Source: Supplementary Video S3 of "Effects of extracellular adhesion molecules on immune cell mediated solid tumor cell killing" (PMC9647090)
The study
The authors pair single immune cells with single solid tumor cells in microwells coated with either bovine serum albumin (BSA, prevents cell adhesion) or fibronectin (promotes it), and use live imaging to ask whether tumor cell adhesion affects immune cell behaviour and killing.

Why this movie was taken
It is the representative T cell example in a BSA-coated well. One mouse OT-1 T cell (yellow outline), which recognises ovalbumin, shares a well with one B16F10-OVA cell (mouse melanoma expressing ovalbumin; blue label, white outline). The outlines were added by the authors. Transmitted-light image with fluorescence overlay; tumor cells were labelled with CellTrace Far Red according to the methods, presumably the blue here. The medium contained SYTOX Orange, a dead-cell dye; it is unclear whether that channel is displayed. Single panel; the dark-edged rectangle is the microwell (nominally 50 x 45 µm). Frames 5 min apart, clock hh:mm, 00:00 to 02:45. Scale bar 10 µm.

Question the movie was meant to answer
How does the T cell move and contact the tumor cell in a BSA-coated well, and what happens to the tumor cell over time?

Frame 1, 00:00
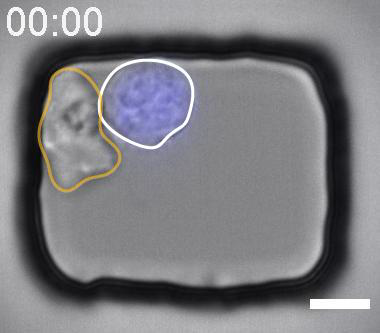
The system is a one-to-one encounter between a killer T cell and its target. The OT-1 T cell carries a receptor for an ovalbumin peptide, which B16F10-OVA melanoma cells can present on MHC class I. In other work, recognition makes such T cells stop crawling, tighten the contact through integrins and actin into an immune synapse, and release perforin and granzymes or engage Fas, so that the target dies over minutes to hours. The usual integrin partner is missing here: B16F10 cells lack ICAM-1, and OT-1 cells kill them without LFA-1 but need the integrin linker talin (PMC9184626). BSA denies the melanoma cell an adhesive floor, and the experiment asks whether a rounded, unanchored target changes how the T cell moves, holds on and kills.

The two cells already touch at the first time point, along only about 5 µm, so the start of contact was missed. The melanoma cell is nearly round, about 15 µm across, as expected without matrix to spread on, and it holds its tracer dye, consistent with an intact membrane. The T cell is elongated to about 20 µm, with one flank against the target, a lobe reaching past the target's lower side and a cluster of dark granules inside its body. That irregular shape suggests an active, actin-driven cell probing its surroundings, although the well corner may also mould it. One frame cannot show whether this contact is a signalling synapse or a passing touch, and the target shows no clear sign of death.

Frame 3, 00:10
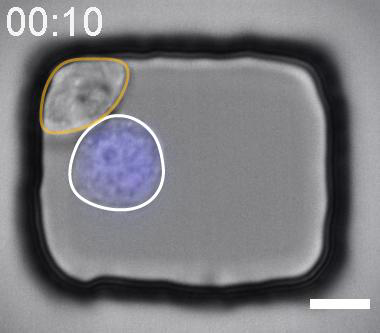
The T cell reshapes while staying in contact, and the unanchored melanoma cell is carried along with little resistance. In the first five minutes the T cell withdraws the lobe beneath its target and extends a new one along the upper wall, into the space the target is leaving. The target's centre shifts about 8 µm, then only 3–4 µm more as the T cell draws that lobe back and settles into the corner as a more compact lens. Switching protrusions this quickly fits actin-driven probing, and the corner probably gives the T cell walls to brace against where BSA offers little grip. Pushing is the simplest reading, though pulling or drift could contribute.

The interface broadens to roughly 10 µm midway, then shrinks by more than half, to about 4–5 µm. The cells therefore nearly lose their shared face and end edge to edge, which looks more like scanning than a settled early synapse, though no calcium or granule marker is shown. The target stays round, similar in size and dye-filled, with no blebbing, so there is no visible sign of a lethal hit yet.

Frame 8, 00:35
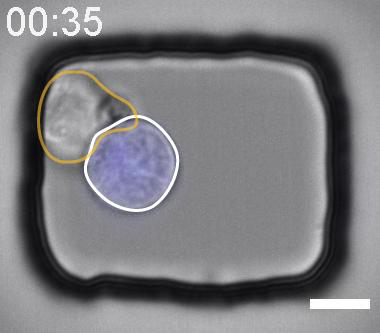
The T cell now holds on to the melanoma cell while continuing to reshape. The target does not simply drift off: its centre swings about 7–8 µm toward the middle of the well by 00:20, returns by 00:25, then moves out again by about 6 µm at 00:35, with the T cell touching it at every time point. Repeated return favours an adhesive tether, so my earlier emphasis on pushing was too simple. The molecule is unknown: B16F10 cells lack ICAM-1, so a talin-linked integrin other than LFA-1, or the antigen receptor itself, is the better guess (PMC9184626). On BSA, little else restrains the target.

The T cell body stays in its corner while its dark granules, present inside the cell from the start, gather in a lobe beside the contact that keeps changing shape. At 00:25 the lobe lies partly beyond the drawn outline and looks blurred, perhaps raised off the floor. It is probably organelle-rich cytoplasm, possibly a uropod, with the paler round body carrying the nucleus. The cells have shared a face of about 10–12 µm since 00:15, so the broad contact at 00:35 is maintained rather than newly firmed.

The target keeps its size, without blebbing. Its tracer falls by about 40% to 00:30, then partly recovers at 00:35. Recovery cannot be leakage or bleaching, so focus explains at least part of this dip.

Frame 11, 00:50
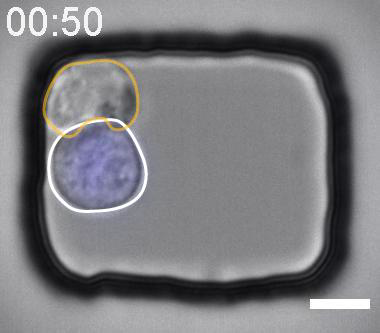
The T cell shifts from a stretched, lobed shape to a compact one while keeping the broad contact it already had. The melanoma cell swings about 4 µm around it by 00:40, then moves only about 2 µm per frame, ending closer to the T cell's corner. Meanwhile the T cell withdraws its end along the side wall and rounds up. By 00:50 its face is drawn as concave against the target, across roughly 12 µm. That width is within the 10–13 µm seen since 00:15, so the contact has not clearly grown. Cupping would fit integrin adhesion and actin spreading at an immune synapse, although the corner also confines both cells and the overlapping outlines may exaggerate the wrap.

The dark granular lobe is drawn into the rounded body and stays near the contact. It may be a uropod collapsing as crawling stops, or organelles moving toward the target; without a granule or centrosome marker these cannot be separated. Timing gives uropod collapse little support as an immediate response to antigen: OT-1 cells elsewhere retract the uropod within a couple of minutes of their first calcium signal (PMC8302442), whereas this lobe has lasted over half an hour. The target keeps its size without blebbing. Its tracer is again near the low level of 00:30, with no swelling, so killing is not yet visible.

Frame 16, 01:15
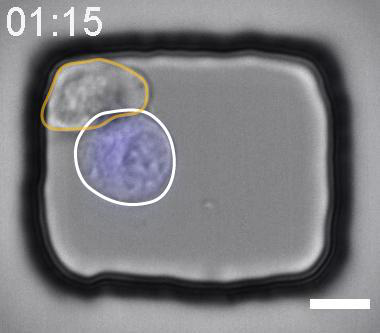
The T cell does not stay compact: it resumes probing while keeping hold of the melanoma cell. At 00:55 its free side becomes notched between two small projections. By 01:00 its face is deeply indented around a narrow peak, 2–3 µm tall, drawn as part of the target. That peak holds much less tracer than the target's body and is dark like the granular T cell material beside it. It may be a thin target edge squeezed or pulled out by actin, or T cell cytoplasm overlying the target; it is gone by 01:05.

The T cell then elongates along the upper wall to about 19 µm, and the target moves with this end, roughly 4 µm between 01:00 and 01:10, before pausing. The dark region stays in that mobile lobe, so sustained organelle docking at the synapse is less convincing.

The target remains about 16 µm across, without persistent blebbing, and its tracer has stopped falling, which argues against a slow leak at this stage. Its interior looks coarser, but focus could explain that; an hour of contact has produced no visible death.

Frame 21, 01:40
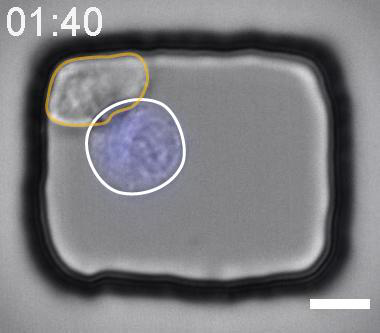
The T cell keeps probing around a contact it does not let go, now with its body anchored in the corner and only its free end cycling. That end tapers into a point at 01:20, retracts by 01:25, sends a thin process along the upper wall at 01:30, broadens into a lobe by 01:35 and shortens slightly by 01:40. Repeated extension and withdrawal within one frame fits actin-driven protrusion without productive migration, probably because adhesion to the target holds the cell back and BSA gives it little traction.

The extending tip is pale and fairly smooth, with the dark region behind it, so this end looks more like a leading edge and my earlier uropod suggestion weakens. The dark region shifts between the lobe and the contact, so lasting organelle docking remains unsupported.

The melanoma cell moves 2–3 µm per frame until 01:30, then nearly stops, as the pair becomes more stable. It stays round, about 16 µm across and dye-filled, without sustained blebbing, so prolonged contact has still produced no visible death.

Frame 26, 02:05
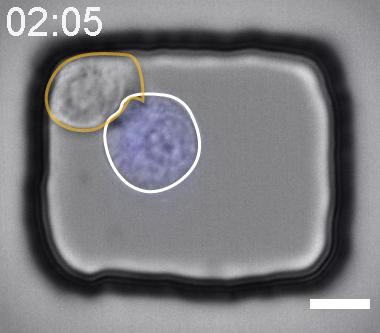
The T cell winds down its free-end probing and rounds into the corner, still touching the melanoma cell. Its lobe along the upper wall extends at 01:45, making the cell about 18–19 µm long, then shortens unevenly. By 02:05 most of the body is a compact mass about 13 µm tall, with a small remnant lobe over the target. Rounding could reflect an antigen-driven stop signal, but lost traction or a pause between probing cycles fits too, and earlier compact phases did not last.

As the lobe retracts, the shared face shrinks from about 12 to 9 µm, so rounding costs the T cell contact rather than adding it. The melanoma cell barely moves until 01:55, then shifts about 1–2 µm per frame toward the middle of the well. T cell rounding may push it outward, or a relaxing lobe may give the tether slack. At 02:05 its contact flank is indented around the T cell, which suggests a deformable, still-loaded junction, though the drawn outlines sharpen this notch.

The target stays about 16 µm across and dye-filled, without blebbing, so two hours of contact have produced no visible death.

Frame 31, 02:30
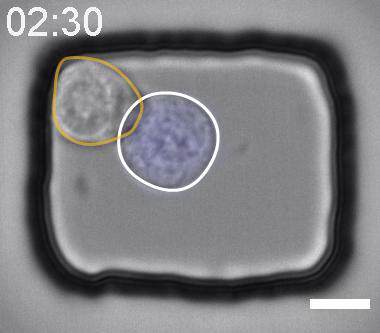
The T cell stays compact for 25 minutes, its longest quiet phase so far. Its lobe along the upper wall is gone by 02:10, and no new one replaces it; by 02:30 the body is about 14–15 µm across and nearly round, with only a blunt taper toward the melanoma cell. This strengthens the case for an antigen-driven stop signal, though fatigue of protrusion or poor traction on BSA would look similar. The shared face is only about 8 µm wide, narrower than during most of the probing phase, so arrest does not come with a spreading contact.

The junction changes shape without breaking. The deep notch in the target relaxes by 02:10, so it was transient rather than a lasting deformation. The target then shifts 2–3 µm, swings partly back by 02:20 and is nearly still by 02:30, consistent with a tether.

Dark material lies beside the contact in these frames, but similar dark patches were there through most of the encounter, so it does not mark fresh organelle docking; folded or overlapping membrane is equally plausible.

The target stays about 16 µm across, round and unblebbed. Its tracer drops by about 30% between 02:05 and 02:20 after more than an hour near a plateau, and stays low. Bleaching or focus could explain this, and so could early leakage; without swelling, death is still not visible.

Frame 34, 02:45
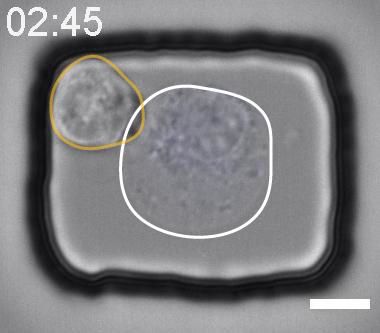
The melanoma cell now appears to die by swelling first and then losing membrane integrity, while the T cell stays attached. Its size is unchanged at 02:35, but by 02:40 it has grown from about 16–17 to 18 µm, with a pale, organelle-poor margin on the side away from the T cell. Its tracer looks paler at 02:40, yet the total over the cell is unchanged, so this paling is dilution by water entry. By 02:45 it has ballooned to roughly 26 µm, with its granular contents set apart from a clear, expanded region. Tracer brightness falls about fourfold in that step; spreading over twice the area explains roughly half of this, and the total drops by about 40%, too abruptly for bleaching. Leakage through a failing membrane would explain that, though signal too faint to display could inflate it. Cell spreading is unlikely on BSA at this speed.

Perforin pores, or lytic death triggered by granzymes, are probable causes. Lysis could also end an apoptosis already under way: in other work, targets killed by OT-1 cells from adult mice became necrotic only after caspase activity (PMC10265152). No SYTOX signal is evident to confirm permeability, though that channel may not be displayed, and spontaneous death cannot be excluded. The preceding compact phase would fit delivery of a lethal hit, though its timing is unknown. The T cell remains rounded at about 15–16 µm, without visible detachment by the last frame.

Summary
An OT-1 T cell can recognise ovalbumin peptide on a B16F10-OVA melanoma cell, grip it and kill it with perforin and granzymes or Fas; BSA leaves the target rounded and easily moved. The cells already touch at 00:00 and their outlines meet at every time point. Until about 01:45 the T cell stays near its corner, repeatedly extending and withdrawing lobes across a shared face that is mostly 9–13 µm wide. The melanoma cell swings away and back (00:10–00:35), which suggests an adhesive tether; B16F10 cells lack ICAM-1, so this is probably an integrin other than LFA-1, or the antigen receptor (PMC9184626). Early compaction (00:50) does not last. From 01:45 the T cell retracts its free lobe, and from 02:10 it stays compact with a contact of about 8 µm, consistent with an antigen-driven stop signal or simply lost traction. The target keeps its size until 02:35, although its tracer has dimmed by more than half in uneven steps. It then enlarges at 02:40 with no loss of total tracer, and balloons to about 26 µm with roughly 40% of the remaining tracer lost by 02:45. This is probably lytic death caused by the still-attached T cell, though the lethal hit itself is not visible.

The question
The movie answers this partly. Movement and contact are clear: the T cell reshapes vigorously without migrating across the well, and keeps a remodelling contact throughout (00:00, 00:35, 01:15, 02:05). Its prior approach is missing, so contact lasts at least 2 h 35 min before the visible change. The target's fate is fairly clear: it stays round through 02:35, then swells and leaks dye at 02:40–02:45, as expected if its membrane fails. No SYTOX signal is evident; it is visible in the paper's NK cell example on BSA, but may not be displayed here. T cell causation is inferred from contact alone. In the companion fibronectin movie the T cell stays mostly compact and the spread target rounds up late, keeping its tracer without ballooning by 04:40. One pair per condition, without an antigen-negative comparison, cannot show what BSA changes.

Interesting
1. The target swells before it loses dye, and balloons within ten minutes without sustained blebbing or shrinkage beforehand. This suggests a lytic end, through perforin or gasdermin pores; moderately confident. Earlier caspase activity is not excluded, because necrosis followed it in other OT-1 killing (PMC10265152) and brief blebbing could fall between frames. Image annexin V, a caspase-3 reporter and SYTOX every 30 seconds, with perforin-deficient T cells or gasdermin E-deficient targets.

2. Death follows about half an hour of T cell quiescence, during which the contact is narrower than before and the tracer takes a further, unexplained drop (02:05–02:20). Arrest may mark a mature synapse delivering the hit after long scanning, and the drop could be an early leak; low confidence from one pair. Image calcium, LAMP-1 and centrosome position with a second tracer, and test whether arrest predicts death across many wells.

3. The target is pulled back repeatedly (00:25) and its contact flank is indented (02:05), so the T cell may load an unanchored target without the LFA-1–ICAM-1 pair; in other work, force aids perforin pore formation (PMC10869718). Low confidence, since drawn outlines exaggerate shape and the peak at 01:00 holds little tracer. Image membranes in 3D, inhibit actomyosin or remove talin, and compare BSA with fibronectin.

